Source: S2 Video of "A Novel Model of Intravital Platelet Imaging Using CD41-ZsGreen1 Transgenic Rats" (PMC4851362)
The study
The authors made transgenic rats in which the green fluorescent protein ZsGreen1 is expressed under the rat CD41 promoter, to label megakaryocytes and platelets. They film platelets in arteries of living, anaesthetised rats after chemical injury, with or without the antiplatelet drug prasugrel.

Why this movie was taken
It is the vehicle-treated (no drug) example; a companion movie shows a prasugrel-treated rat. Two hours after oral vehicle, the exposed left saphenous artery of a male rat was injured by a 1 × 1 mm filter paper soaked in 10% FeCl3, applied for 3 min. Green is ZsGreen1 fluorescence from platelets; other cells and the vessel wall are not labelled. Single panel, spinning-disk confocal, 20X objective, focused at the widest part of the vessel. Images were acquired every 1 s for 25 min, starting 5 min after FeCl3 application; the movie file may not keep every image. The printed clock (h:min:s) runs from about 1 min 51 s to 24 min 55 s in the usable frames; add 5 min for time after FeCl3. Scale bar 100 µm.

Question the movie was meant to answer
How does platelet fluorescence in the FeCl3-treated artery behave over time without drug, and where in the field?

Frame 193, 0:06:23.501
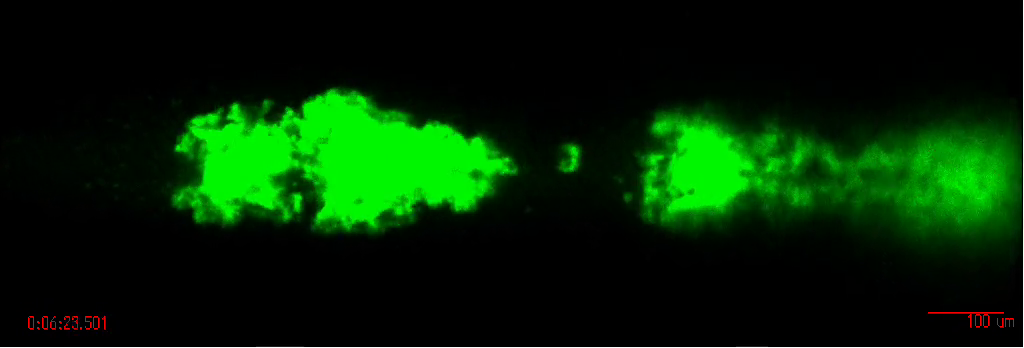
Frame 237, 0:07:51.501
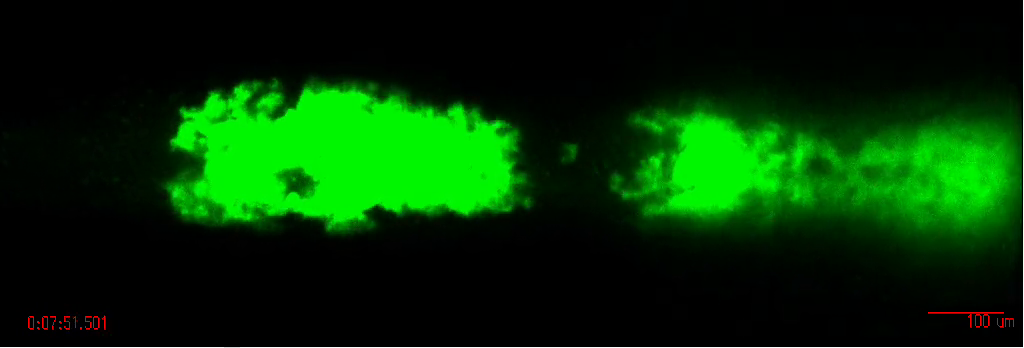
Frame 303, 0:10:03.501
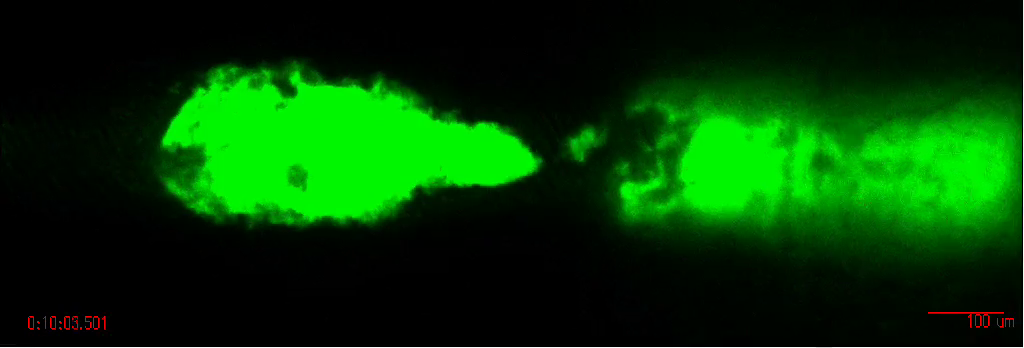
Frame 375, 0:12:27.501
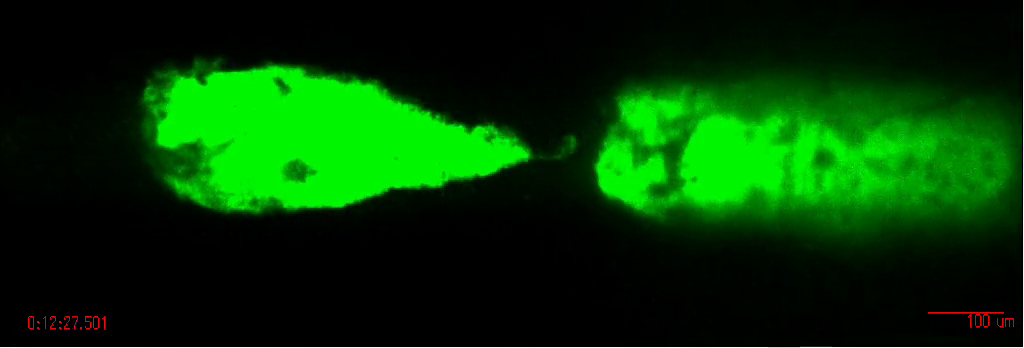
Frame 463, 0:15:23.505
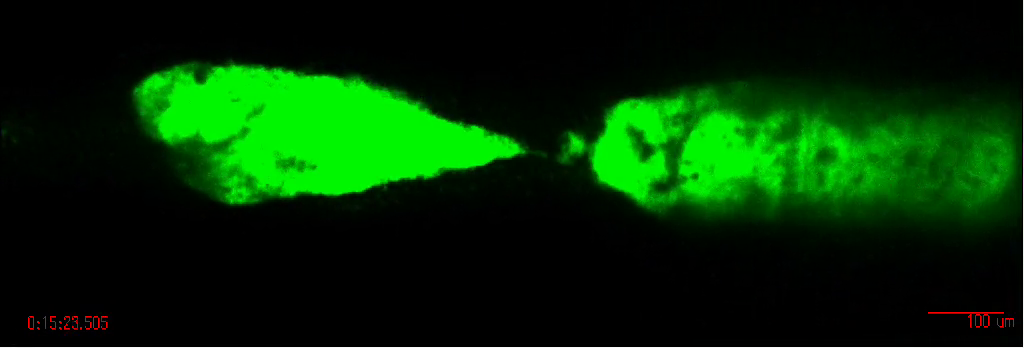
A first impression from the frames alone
The thrombus end changes from blunt to knob to cone to thread, as if it were a yielding fluid. Seen: between 8:23 and 9:03 the broad ragged end becomes a smooth rounded knob behind a waist. By 10:03 it is a point, and by 10:23 a thin strand leaves the tip toward the gap hook. The end gets slightly longer while it thins, and its outline becomes smooth. Pure erosion would not lengthen it, and uniform contraction would shorten it. Inference: cohesive platelets may yield and flow under shear, with an effective surface tension rounding the mass before drag draws it out, much like a viscous drop pulled to a tip. The notes proposed fringe stripping plus contraction; material flow is a third possibility. A change in the imaged section could mimic part of this.

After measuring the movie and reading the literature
Clot tip tapers, but flow is not shown
The end of one platelet clot in a rat artery goes from blunt to rounded to pointed in about two minutes, but it moves sideways, loses a fifth of its visible area and stays almost wholly within space it had just occupied, so the movie cannot show that the clot flowed like a thick liquid.

What cannot be tested comes first. Whether platelets inside the clot move past one another is the heart of the proposal, and the clot end is saturated in a single plane. The one fixed mark is probably a tissue shadow. Detached pieces were not tracked, and flow direction is inferred.

The shape change itself is real, seen once in one thrombus. The right-hand end is broad and ragged at frames 239-259, a smooth knob behind a waist at 271-291, a cone by 303, then a thin-tipped cone. Width behind the tip falls from 62 to 17 px between frames 249 and 325.

The argument for a yielding fluid was that the end lengthens while it thins. It does advance 7-13 µm between frames 273 and 303, but frame 273 follows a loss. The same tip pixels were bright at 263-267, dim at 271-275, bright again at 303 and dim at 311. The frame-303 end lies 100%, 99% and 95% inside the outlines of frames 241-267 at three thresholds, and 99%, 97% and 93% without the strand frames; the test does find new area against frames 271-275 alone. Meanwhile visible area falls 19%. The thread is not a final stage, because a strand bridges the gap before the knob and bridges recur.

Platelet loss with re-accretion remains my first choice, at about 40%. The paper reports thrombi that repeatedly detached and re-formed in some rats. Several measurements count against it. The lower edge recedes smoothly in 15 of 15 steps, no single loss dominates, the upper edge moves outward by about 9 px, and debris is not more frequent. Comparing outlines, a sideways shift plus a 23% narrowing reproduces the change well (overlap 0.89, against 0.59 with no move). The end may therefore have swung or tilted, and contraction may have narrowed it. Narrowing is about 11 µm per side in a minute, not far above the 4-8 µm/min published for shrinkage downstream. Whole-field focus and drift were steady, but local movement in depth is open. True creep is not excluded; I give it about one in ten.

Neither other movie holds a comparable clot. Fig 5A shows the final taper; the sequence is neither described in the passages read nor plotted. Torch-like thrombi, downstream shrinkage and viscoelastic clot models are in print.

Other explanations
(1) Sideways swing or tilt of the end, or a change of imaged section, about 25%. For: midline shift alone raises overlap from 0.59 to 0.77; best rigid move gives 0.76; smooth motion; edge sharpness changes. Against: width still falls 23%; the right thrombus shows only about 2 px drift and steady texture contrast, 6.4-7.1, so no whole-field focus change. A local z movement is open. One-sided loss plus gain on the other flank would give the same outline.
(2) Platelet contraction, about 15%. For: smooth narrowing, about 11 µm per side in 60 s once the midline shift is removed, and a sharper outline. This is only about 1.4-2.7 times the 4-8 µm/min shrinkage in PMC7596481, so speed does not exclude it. Against: it does not by itself advance the tip.
(3) Viscous or yielding flow with effective surface tension, about 12%. For: smooth, sharp, rounded knob; 7-13 µm advance while narrowing. Against: area loss, earlier occupancy of the same space, strand before knob. Not excluded, since the interior is saturated.
Remainder, about 8%: other mixtures.

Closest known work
Nearest: PMC4627739 (passages opened), a model in which adhering platelets are moved along the thrombus boundary by flow, giving 'torch-like' shapes like those in mice. Same: streamlined taper. Differs: growth model, no knob stage.
PMC7596481 (passages opened): in vitro aggregates shrink more downstream, 4-8 µm/min; it cites Ono et al. 2008 (not opened) for contraction fastest downstream. Differs: in vitro stenosis, no shape sequence.
PMC10275038 (passages opened): simulated thrombus as viscoelastic fluid that stretches and embolizes. Same idea as the flow reading; simulation only.
PMC7224566 (passages opened): simulated poro-viscoelastic thrombus with pinch-off; effect of surface tension on mechanical properties negligible.
Left as new: one described in vivo blunt-knob-cone sequence, without an established mechanism. Other search hits not opened.

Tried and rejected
My earlier reading that loss was one-sided and too fast for contraction is withdrawn: after removing the midline shift, narrowing is about 8 px per side. Interior tracking: the end is saturated. Fixed notch at x about 470: probably a shadow of overlying tissue, since it persists as new material arrives; not used against flow. Texture registration near the tip (shifts of about 2 px or less) has the same confound and its positive control failed because the box clipped the edge; discarded. Dots near x=440-444: inconsistent registration. Hook centroid: disturbed by passing aggregates. First rigid search hit its angle limit, repeated wider. Debris count: noisy, maximum 135 px in one frame, no support for more shedding. S3 pixel counts carry a constant offset and are not used quantitatively.

